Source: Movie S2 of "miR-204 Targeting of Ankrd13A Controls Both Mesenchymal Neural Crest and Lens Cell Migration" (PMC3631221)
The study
The authors lower miR-204 activity with an injected morpholino, or raise it with a mimic, in medaka embryos and cultured cells, and test whether it affects cell migration and shape.

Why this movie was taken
It is the knockdown member of a set of three (control, miR-204 morphant, miR-204 overexpression). It shows a living olTrpm1:GFP transgenic embryo injected at the one-cell stage with a morpholino against miR-204. Green is GFP, used by the authors to mark migrating neural crest cells. Figure 1 describes such movies as dorsal views of the trunk, starting at stage 24. Single panel; by the methods, each frame is a maximum projection of a z-stack (2 µm steps over 98 µm), taken every 5 min at 27°C. The printed clock runs from 0 to 5 h 40 min, although the caption mentions 8 h; some frames are repeats. No scale bar; the scale of this file is unsure.

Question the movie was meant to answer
How do individual GFP-marked neural crest cells move, and what shape are their protrusions, when miR-204 activity is reduced?

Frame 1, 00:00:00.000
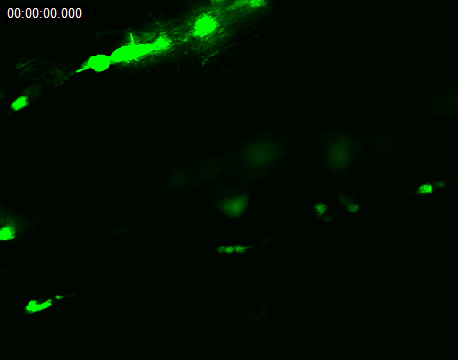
The neural crest cells in this medaka trunk are migratory progenitors. In vertebrates generally, such cells leave the dorsal neural tube, loosen their junctions and crawl along defined paths to become pigment cells, neurons and glia. To crawl, a crest cell pushes out actin-driven protrusions, attaches them to matrix or neighbours, then contracts its rear, with Rho-family GTPases balancing these steps. miR-204 silences target mRNAs, so the morpholino should release those targets. The movie asks whether this alters how the cells move or the protrusions they make.

At the start, the olTrpm1:GFP cells are already dispersed unevenly. Several strongly expressing cells line up in an oblique file, probably along a shared route or tissue border. There, a rounded cell abuts an elongated one and sends a tapering process along the file toward the next, separate cell; a short spike projects sideways from the elongated one. Saturated GFP hides the boundary between the two, so their contact is uncertain. Fine, weakly labelled strands around the file may be thin processes. Elsewhere, solitary cells are small and compact, or lobed with a thin tail; the beaded ones could be constricted cells or fragments. The dim, diffuse bodies are harder to assign. These shapes suggest polarity, but neither movement nor a knockdown effect can be judged yet.

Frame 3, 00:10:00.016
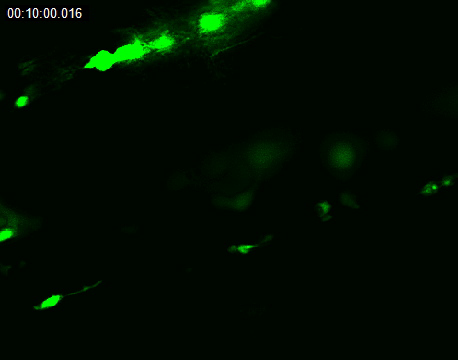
At least one solitary crest cell is now crawling, led by a single long protrusion. The cell with the thin tail lengthens that process ahead of itself, and its body follows in the same direction, farther than the slight common shift of its neighbours, which is probably embryo growth or drift. The "tail" is therefore its leading process. The lobed rear meanwhile gathers into a compact spindle with a short trailing point, as expected if actin extends the front while actomyosin contracts the back.

The beaded cell seems to move the same way: its swellings merge into one body behind a tapering process, favouring a constricted living cell over fragments.

In the file, protrusions are less persistent. The sideways spike lengthens and hooks by 5 min, then is gone by 10 min, suggesting probing without stable adhesion. The rounded cell's process becomes shorter and broader, and the elongated cell's far end now looks like a separate body, perhaps a neighbour previously merged by saturation. Without the control, none of this can be attributed to miR-204 loss.

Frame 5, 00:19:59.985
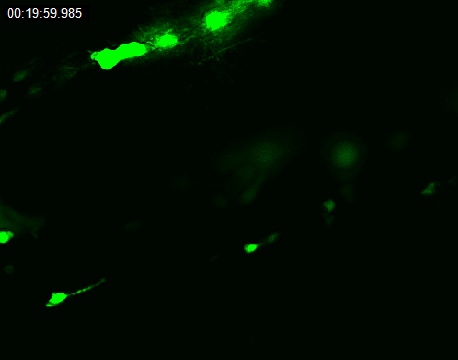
The two solitary crest cells are now mostly hauling themselves forward rather than extending. In the thin-tailed cell, the leading tip advances no farther than the common drift, while the body gains on it and the rear gains most, so the cell shortens and thickens. That fits a front anchored by adhesions while actomyosin pulls up the rear. The beaded cell does the same: its trailing lobe is drawn into a compact body, while a swelling persists ahead on a thin bridge, so cytoplasm may be flowing forward, though a second cell there is possible.

In the file, the rounded cell loses its tapering process by 15 min, then raises a small lobed protrusion, probably a ruffle or bleb, at that end but on the other flank. It tests new positions without clear net migration.

The small bright cell beyond it dims as a faint strand appears; by 20 min only the strand remains near its place. It may have elongated and crawled away along it, or left the imaged depth.

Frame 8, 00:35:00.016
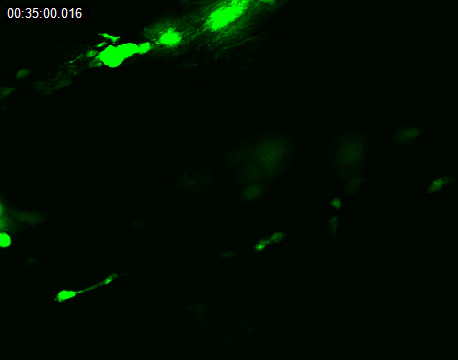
The solitary crest cells are out of step, one reaching forward while the other hauls itself in, so extension and retraction alternate within each cell's crawl. The thin-tailed cell has resumed reaching: its front outruns the common drift while its body barely does, so it lengthens again. The tip swells from 25 min and fine strands appear ahead of it, as if actin were building a small growth-cone-like front. In the beaded cell the rear closes on the front swelling, which holds its place apart from drift and brightens as the rear dims. That supports cytoplasm flowing forward within one cell rather than two cells.

In the file, the rounded cell withdraws its flank lobe. A separate-looking fragment beside it enlarges and branches by 35 min, while ragged strands fan out beyond its free end. These are probably protrusions joined by necks too thin to see, though a neighbour could contribute. The elongated cell pushes a blunt lobe the opposite way, toward the next cell. Both bodies only drift, so this activity is still not producing travel.

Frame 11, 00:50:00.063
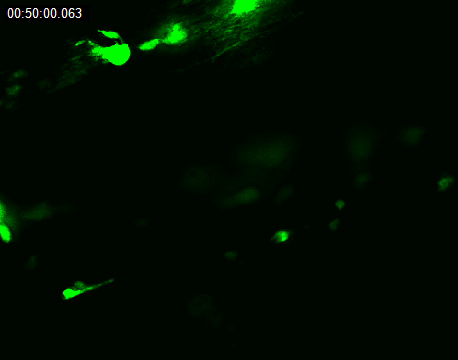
The crest cells are mostly retracting, but only one turns this into travel. The beaded cell completes its stride: its rear swelling thins to a short tail, then disappears into the front body, which only drifts with its neighbours. That confirms one cell moving its contents into an anchored front, probably under actomyosin contraction.

The thin-tailed cell's reach fails. Its swollen tip and fine strands are lost, its rear pulls in, and by 45 min a lobe bulges from its flank near the body. Actin assembly may be shifting to a new site there.

In the file, the rounded cell becomes nearly spherical as the bridge beside it is drawn in and breaks. The spindle left beyond merely drifts, so the gap opened by retraction. The "elongated cell" was therefore probably the rounded cell's own arm, though a second cell could be hidden behind it. A thin stalk now reaches the side fragment, supporting the thin-neck idea. Those surviving protrusions make pre-division rounding less likely.

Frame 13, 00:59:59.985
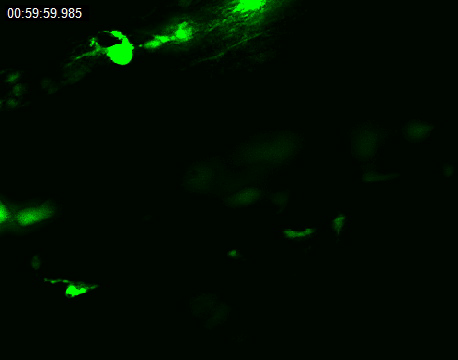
The thin-tailed crest cell is probably repolarizing. By 55 min it sends out a new thin process from its flank lobe, pointing opposite to the old front; by 60 min this is thicker and beaded, while its tip has barely moved. The old leading process shortens over the same interval. This supports actin assembly moving to a new site as the former front loses adhesion. The body has not followed the new process, so a turn is not yet established.

The compact cell farther along the trunk, probably the beaded one, stretches between 55 and 60 min. Its leading end outruns the common drift and its rear follows less far, fitting the start of another stride.

In the file, the rounded cell's thin stalk fills into a broad curved arm, confirming that the side fragment is its own branch. Its ragged protrusions narrow into a branched process, so it is remodelling without travelling. The knockdown's contribution still cannot be separated without the control.

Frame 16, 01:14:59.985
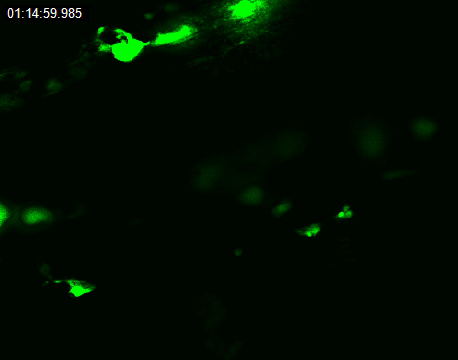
The rounded crest cell is shifting its protrusions from one side to the other. Its fine branched process fades and withdraws into a short, broad lobe by 70 min, while the opposite pole draws out into a point that appears to meet the spindle by 75 min. Fresh outgrowth could have closed the gap, but a thread too thin to see may have survived the earlier break. The curved arm shortens and breaks up, and the body still only drifts.

The thin-tailed cell meets a neighbour with its new process. The process retreats briefly at 65 min and becomes beaded, but by 70 min its tip is back where it was at 60 min, although the surrounding tissue has drifted on; an attached tip would behave this way. There it hooks beside a small, dim crest cell, which draws out a point toward it, and the two appear to touch by 75 min. The old front keeps shortening, but the body has not yet followed the new process, so the turn is unsettled.

The compact cell that began a stride gathers its rear faster than its front advances, completing another extend-and-haul cycle. Its neighbour travels beyond drift too, briefly stretching toward it at 70 min. Both end up lobed, perhaps from blebs or ruffles.

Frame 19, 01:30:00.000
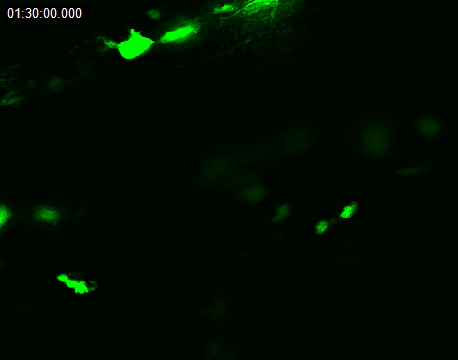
The crest cells are again pulling in more than they spread, and the trailing member of the compact pair turns this into travel. It gathers its pointed rear and advances beyond the common drift, fastest after 85 min, while its partner tightens its lobes into a smooth oval and only drifts. A faint strand spans the narrowed gap by 90 min, probably a protrusive contact.

The thin-tailed cell makes a partial turn. By 80 min the process opposite its old front is continuous, then it shortens and thickens, ending in a swelling, while the old front stays dim. The bulk of the GFP slips back against the drift, so cytoplasm is probably entering the new process. The small dim neighbour stays at the process tip until 85 min; by 90 min it is gone from there and faint signal overlaps the cell, so it may be crawling over or under it.

In the file, the rounded cell retracts its curved arm into a stub and edges slightly toward the spindle. Their junction thickens at 80 min, then thins, suggesting an unstable contact. Farther along, a bright body finishes leaving across the edge of the field. The fine meshwork it leaves in view was already beside it, so this is probably another tissue layer rather than that cell spreading.

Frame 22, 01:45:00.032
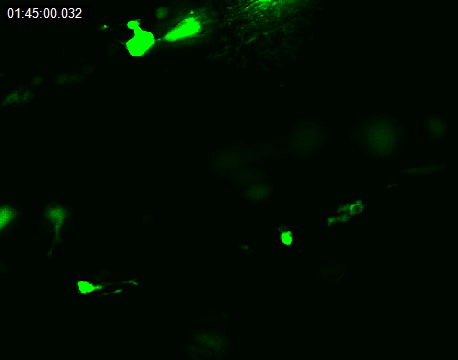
The crest cells are now switching protrusions, and one completes a long stride. The dim oval cell behind the compact pair first shows a spot ahead of it at 95 min; by 100 min a narrow body joins its fading rear to a brightening front, and by 105 min it is compact there. It has crossed the drift direction, probably by contracting its contents into an anchored front.

The thin-tailed cell abandons its turn: its newer process withdraws while two fine, beaded branches shoot out from the old front. Its body only drifts, so this is reach without travel. A dim body like its small neighbour now lies beside the old front, so that cell may have crept past. In zebrafish trunk crest, protrusions collapse on contact (PMC4893160), which could explain the lost process, though depth is hidden here. Another neighbour sends a long, forked process toward it, in roughly the same direction as the striding cell.

The trailing pair member elongates alongside its partner, apparently touching it. The partner shows a GFP-dark disc, perhaps a vacuole or nucleus, and a small swelling appears ahead of both by 105 min. In the file, the rounded cell swaps its branched process for a stalked knob. Its link to the spindle gaps at 95 min, then returns as a thin thread, supporting unstable contact.

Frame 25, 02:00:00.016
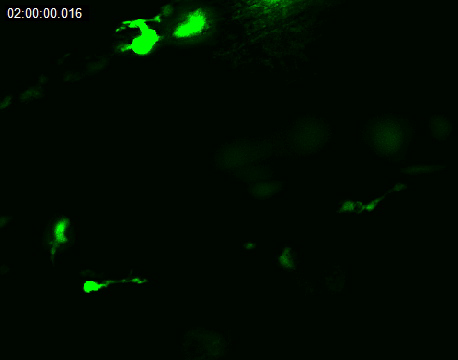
The crest cells are converting protrusions into travel where one process wins. The neighbour with the forked process drives its body into it by 110 min while the tip advances little, then only drifts: a fast haul toward an anchored front. The striding cell takes another stride the same way, growing a dim process by 115 min and shifting into it by 120 min. Its dimming probably reflects spreading or greater depth.

The thin-tailed cell selects a branch: one withdraws by 115 min as the other fills, perhaps because actin and membrane are diverted to the better-anchored tip. Its body still only drifts.

The compact pair overlaps, then draws out along one line. The GFP-dark disc of the originally leading cell now sits in the middle, with one mass behind it and another ahead, from which a long thin process reaches the swelling farther on. Either the trailing cell is passing its partner, or the leading cell is stretching at both ends; overlap hides which.

In the file, the rounded cell's knob branches both ways. Its spindle contact thickens at 115 min, then breaks as the spindle's point retracts, so the bond remains transient.

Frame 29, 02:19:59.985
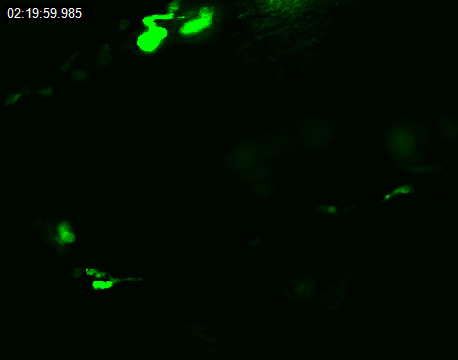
The crest cells are resolving contacts and competing protrusions into single directions. The compact pair separates: a gap opens by 02:10, then the front cell outruns the drift while the rear cell moves against it, rounding briefly at 02:15. The GFP-dark disc goes with the rear cell, so the cell that used to trail has probably overtaken its partner. It kept its heading through the contact, which simple contact inhibition would not predict, although the partner's backward move would fit.

The striding cell keeps crossing the drift, fastest between 02:10 and 02:15, but fades and blurs, probably as it spreads or moves to another depth.

The thin-tailed cell still only drifts. Its chosen branch recedes slightly, while a beaded strand appears at 02:05 and then lies alongside the body, pointing rearward. The small dim neighbour slides the same way, against the drift, just beyond the strand's tip. That suggests another split in polarity, although part of the strand could belong to the neighbour. The nearby larger cell withdraws its process and becomes compact.

In the file, the rounded cell loses its flank process by 02:15 and one side of its forked knob, while the other side thickens into an arm toward the spindle. Its actin-rich growth is probably concentrating there, still without travel.

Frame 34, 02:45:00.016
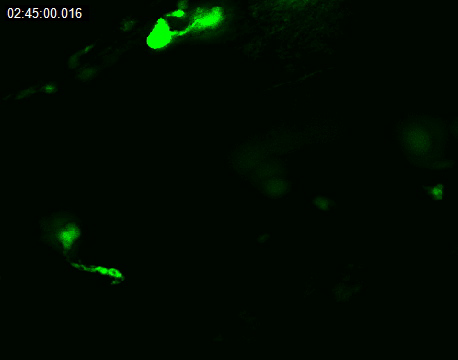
The thin-tailed crest cell finally reverses direction, and the beaded strand beside it was its own new front. The old branch withdraws by 02:30 while the rearward strand becomes continuous and joins the body at a bend. From 02:35 the body bends and empties through this hairpin into the strand, whose far tip barely moves. By 02:45 the cell is nearly straight, with its GFP spread along it. An anchored new front and contraction at the old one probably drive this. The small dim neighbour lies at the strand's tip until 02:25 and then fades, so its contact may have helped hold the tip, but that is a guess.

The compact pair keeps separating. The front cell extends ahead, becomes two-lobed by 02:40, then gathers into the leading lobe, well beyond drift. Its partner keeps slipping slightly against the drift, so it is probably crawling back rather than merely being left behind; whether the contact set that direction is unknown.

In the file, the rounded cell withdraws its curved arm by 02:35, leaving the knob apparently isolated. A bridge to the spindle then forms and thickens by 02:45; its owner is unclear, and the rounded body still only drifts.

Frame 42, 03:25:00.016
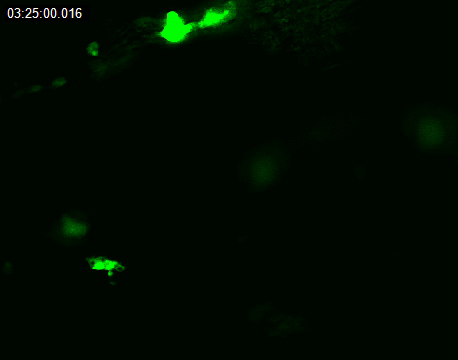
The crest cells are mostly gathering themselves in, and the thin-tailed cell turns its reversal into a short haul. Its new end only drifts while its old end is pulled in, so by 03:25 the shorter, thicker body lies about a third of its length behind where drift alone would put it. Most of this slip comes before 03:00, as expected if the new end is held and actomyosin draws up the rest. The old end pushes out fine threads at 03:00 and from 03:10, but neither lasts, and a small stalked bead forms on the flank. A process linking the new end to the large dim neighbour is clearest around 03:00 and gone by 03:10. The haul stops at about that time, but the process's owner is uncertain, so contact-triggered collapse remains a guess.

In the file, the rounded cell resorbs its knob and edges toward the spindle, slightly beyond drift. Their bridge broadens by 03:00 and, though narrowing later, persists to 03:25, so the contact I called unstable now lasts longer, perhaps under tension.

The elongated cell near the file rounds into two lobes while only drifting. Several dim bodies blur or vanish together by 03:20, suggesting a depth shift rather than migration.

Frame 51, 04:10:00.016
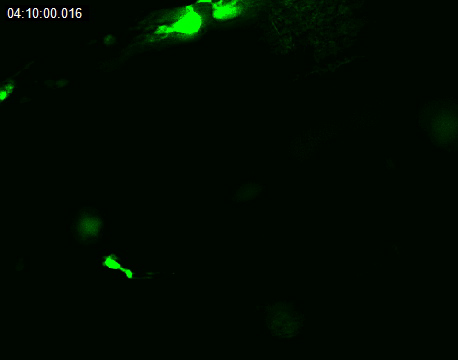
The thin-tailed crest cell repolarizes again, with two ends competing before one wins. Its flank bead disappears, and a fine spike briefly extends from one pole at 03:40. From 03:50 a beaded process grows from the opposite pole; by 04:10 the cell is a dumbbell, with a swollen tip and fine threads ahead. Cytoplasm is probably entering a better-anchored front, although the cell's bulk still lags the common drift.

In the file, the rounded cell's bridge to the spindle thickens at 03:40 but is broken by 03:50 and stays broken, so the longer-lasting contact I described was still temporary. Meanwhile the rounded cell builds a ragged, branching arm on its far side. Growth away from a lost contact would suit contact inhibition, but its body only drifts.

The dim, blurred body in mid-field stretches, then compacts against the drift by 03:55, probably migrating, though its depth makes identity uncertain. A bright cell enters mainly with drift, sending a fine process ahead.

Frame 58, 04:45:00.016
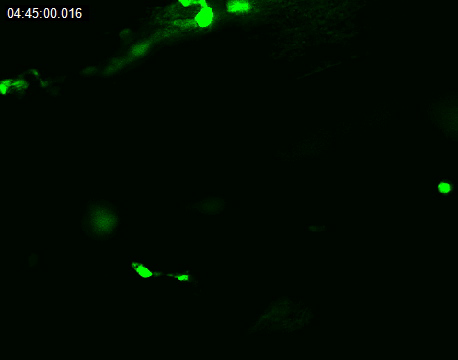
The thin-tailed crest cell finally turns its new front into travel. Its first tip swelling parts from the body at 04:15 but is drawn back by 04:30, so that front did not hold. The threads ahead fork at 04:20, then narrow to one line ending in a faint fan by 04:35, which condenses into a bright knob by 04:45. After 04:20 the body outruns the drift while its rear turns ragged, probably because actomyosin hauls it along an adhesive tether.

In the file, a blurred neighbour already lying beyond the rounded cell brightens and stretches along the file from 04:20, one end toward the rounded cell and the other reaching back against the drift. It was there before the rounded cell's arm filled, so it is not simply that arm growing. The arm fades from 04:35 where it meets this dim chain, so some of its material may join it, or a second body may be leaving from behind the rounded cell.

The dim mid-field cell stretches again, then gathers at its leading end by 04:45, strengthening the case for migration. The cell that entered earlier extends a hooked process ahead. A smooth, round cell brightens within the field by 04:30, more likely entering the imaged depth than switching on GFP.

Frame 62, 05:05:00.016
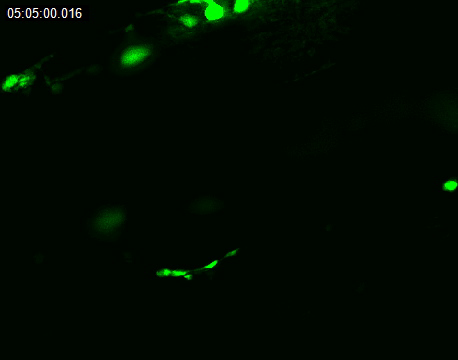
The thin-tailed crest cell makes its clearest advance yet, handing its front to a new branch. By 04:50 a thin process sprouts beside the old knob; by 04:55 it ends in a bright swelling and the knob shrinks to a stub. The tip then grows beyond this swelling, which stays nearly in place. The knob refills by 05:00 but only drifts, so it is probably a still-anchored side branch. The body, fastest after 04:55, moves well beyond drift up to that branch and narrows as its rear follows. Actin growth ahead and contractile pulling behind now probably overlap rather than alternate.

In the file, the stretched neighbour gathers into a brighter, separate oval by 05:05, its bulk shifting against the drift toward the end that had reached back. This looks like a stretch-and-gather cycle of a cell in its own right, although the brightening may also reflect compaction or depth. The cell that entered earlier replaces its hooked process with a straighter one while mainly drifting.

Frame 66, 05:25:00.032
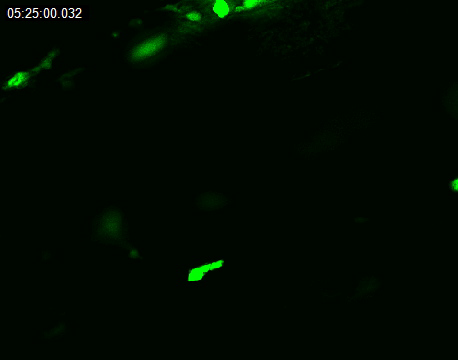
The thin-tailed crest cell completes its fastest haul, pouring itself into the side branch it had seemed to abandon. The stubby knob swells from 05:10 while only drifting; the rear thins and is pulled into it, and by 05:20 the knob has become the main body. In 20 min the bulk of the cell gains more than half a body length on the drift. Meanwhile the long forward tip shrinks back to its swelling by 05:25, so the reach beyond the knob is given up even as the body advances. Both ends converge on two stationary points, probably adhesions under actomyosin tension, and the cell becomes a short, bright club as its GFP is concentrated. This supports the knob being anchored, but the overlap of front growth and rear pulling I described was brief.

The dim, deeper-looking cell behind it fills a process tipped by a swelling and turns its body toward it. The tip only drifts, so it may be anchored.

In the file, the oval cell elongates and moves back toward the rounded cell, beyond drift, as if starting the next cycle. The cell that entered earlier thickens its straight process without advancing the tip.

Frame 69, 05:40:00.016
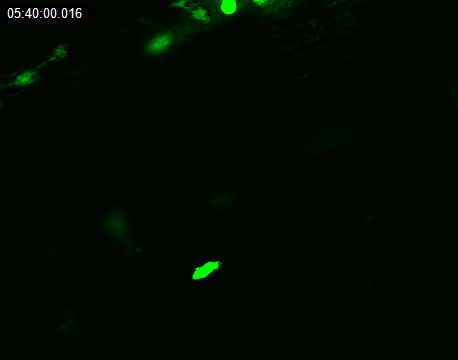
The thin-tailed crest cell finishes collapsing its long process. By 05:30 its forward tip has pulled back into the body, so the tip swelling I thought anchored has given way. The old knob then thickens into a spindle that lags the common drift, a slight net move toward the knob. Only a faint, brief point probes from the retracted end, as if contraction still outweighs new actin assembly there.

The cell that entered earlier does the opposite. The swelling along its process runs beyond drift to the tip, mostly after 05:35, leaving a thin neck while the body dims and trails fine threads rearward. Cytoplasm is probably flowing into a better-held front, though a second cell there is possible.

Near the file, the oval cell draws up its rear while its front only drifts, completing another haul.

Thus miR-204-depleted crest cells can still extend, haul and reverse, but with frequently abandoned protrusions; only the control can show whether that is abnormal.

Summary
Crest cells crawl by extending a process, anchoring it and contracting the rest of the body toward it. The GFP shows cell shape; actin, adhesion and actomyosin are inferred. The beaded cell moved its contents into an anchored front by 00:50, and a dim oval cell strode across the common drift from 01:30 to about 02:20. A compact pair overlapped around 01:50, then separated between about 02:00 and 02:45, the trailing cell probably having passed its partner.

The thin-tailed cell advanced early, then mostly changed direction. Its front failed by 00:50, rival processes competed from 00:55 to 02:20, one of them meeting a small neighbour, and its body reversed through a hairpin by 02:45 and hauled back slightly. From 04:20 to 05:20 it clearly outran drift, then shortened to a spindle by 05:40. Allowing for drift, it ended about one body length from its start after a path at least three times as long. In the file, the rounded cell repeatedly built and withdrew branched arms and broke contacts with its neighbour, while its body mainly drifted. Several cells left the field or imaged depth.

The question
The movie answers partly. With miR-204 reduced, individual cells still migrate, but in bouts of extending and hauling, with pauses and reversals. Protrusions range from long, thin or beaded processes with swollen tips (02:00, 04:10) to short lobes and ragged branched arms (00:50, 02:00). Many are abandoned within 5–20 min. Productive travel is clearest at 00:10–00:50, 01:35–02:20 and 04:20–05:20. The file runs on to 08:00, where the thin-tailed cell stays short and roughly drifts until about 07:30, then elongates and advances again.

The control looks different. Its followed cell stays a long spindle, branching and rebuilding its leading process but keeping one heading for 8 h; its path is almost straight (net distance 0.98 of path, against 0.13–0.36 for the thin-tailed cell after drift removal). Its long axis varies by about 3°, against about 26°, and it is about eight times longer than wide, against fewer than three. So the morphant cell is less polarized and less persistent than this control cell. That comparison has one cell per movie, perhaps in different places. In the overexpression movie one cell holds its axis and another does not, so cells differ within one embryo. An effect of miR-204 is suggested, not shown. In cancer cells, miR-204 loss activates AKT/mTOR/Rac1 signalling and reorganizes actin (PMC3528651); excess Rac1 could multiply fronts, but nothing here reports it. The unknown scale, drift, saturation and projection limit speed comparisons.

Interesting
First, the thin-tailed cell draws its body into whichever process holds, even a side branch (02:30–02:45, 05:10–05:20), while the control cell keeps one front. Adhesion may select direction, and miR-204 may help keep a single front. Confidence is moderate for the first, low for the second. Imaging actin, paxillin and myosin in many control and morphant cells, then severing one process by laser, would test it.

Second, contact did not simply repel cells. The trailing cell of the pair probably kept its heading past its partner, judged by a GFP-dark disc that stayed with the partner, while the partner moved back. In zebrafish trunk crest, protrusions collapse on contact (PMC4893160). Confidence is low: it is one pair with overlap. Membrane labels in two colours and counts of collisions in control and morphant embryos would test it.

Third, the strongly labelled rounded file cell protruded for hours with little travel, while some dimmer cells strode. High olTrpm1 reporter expression might accompany pigment-cell differentiation and settling, or its location might restrain it. Confidence is low, because depth affects brightness and the bright thin-tailed cell also moved. Drift-corrected tracking with calibrated GFP intensity, a nuclear marker and later fate tracing would test it.

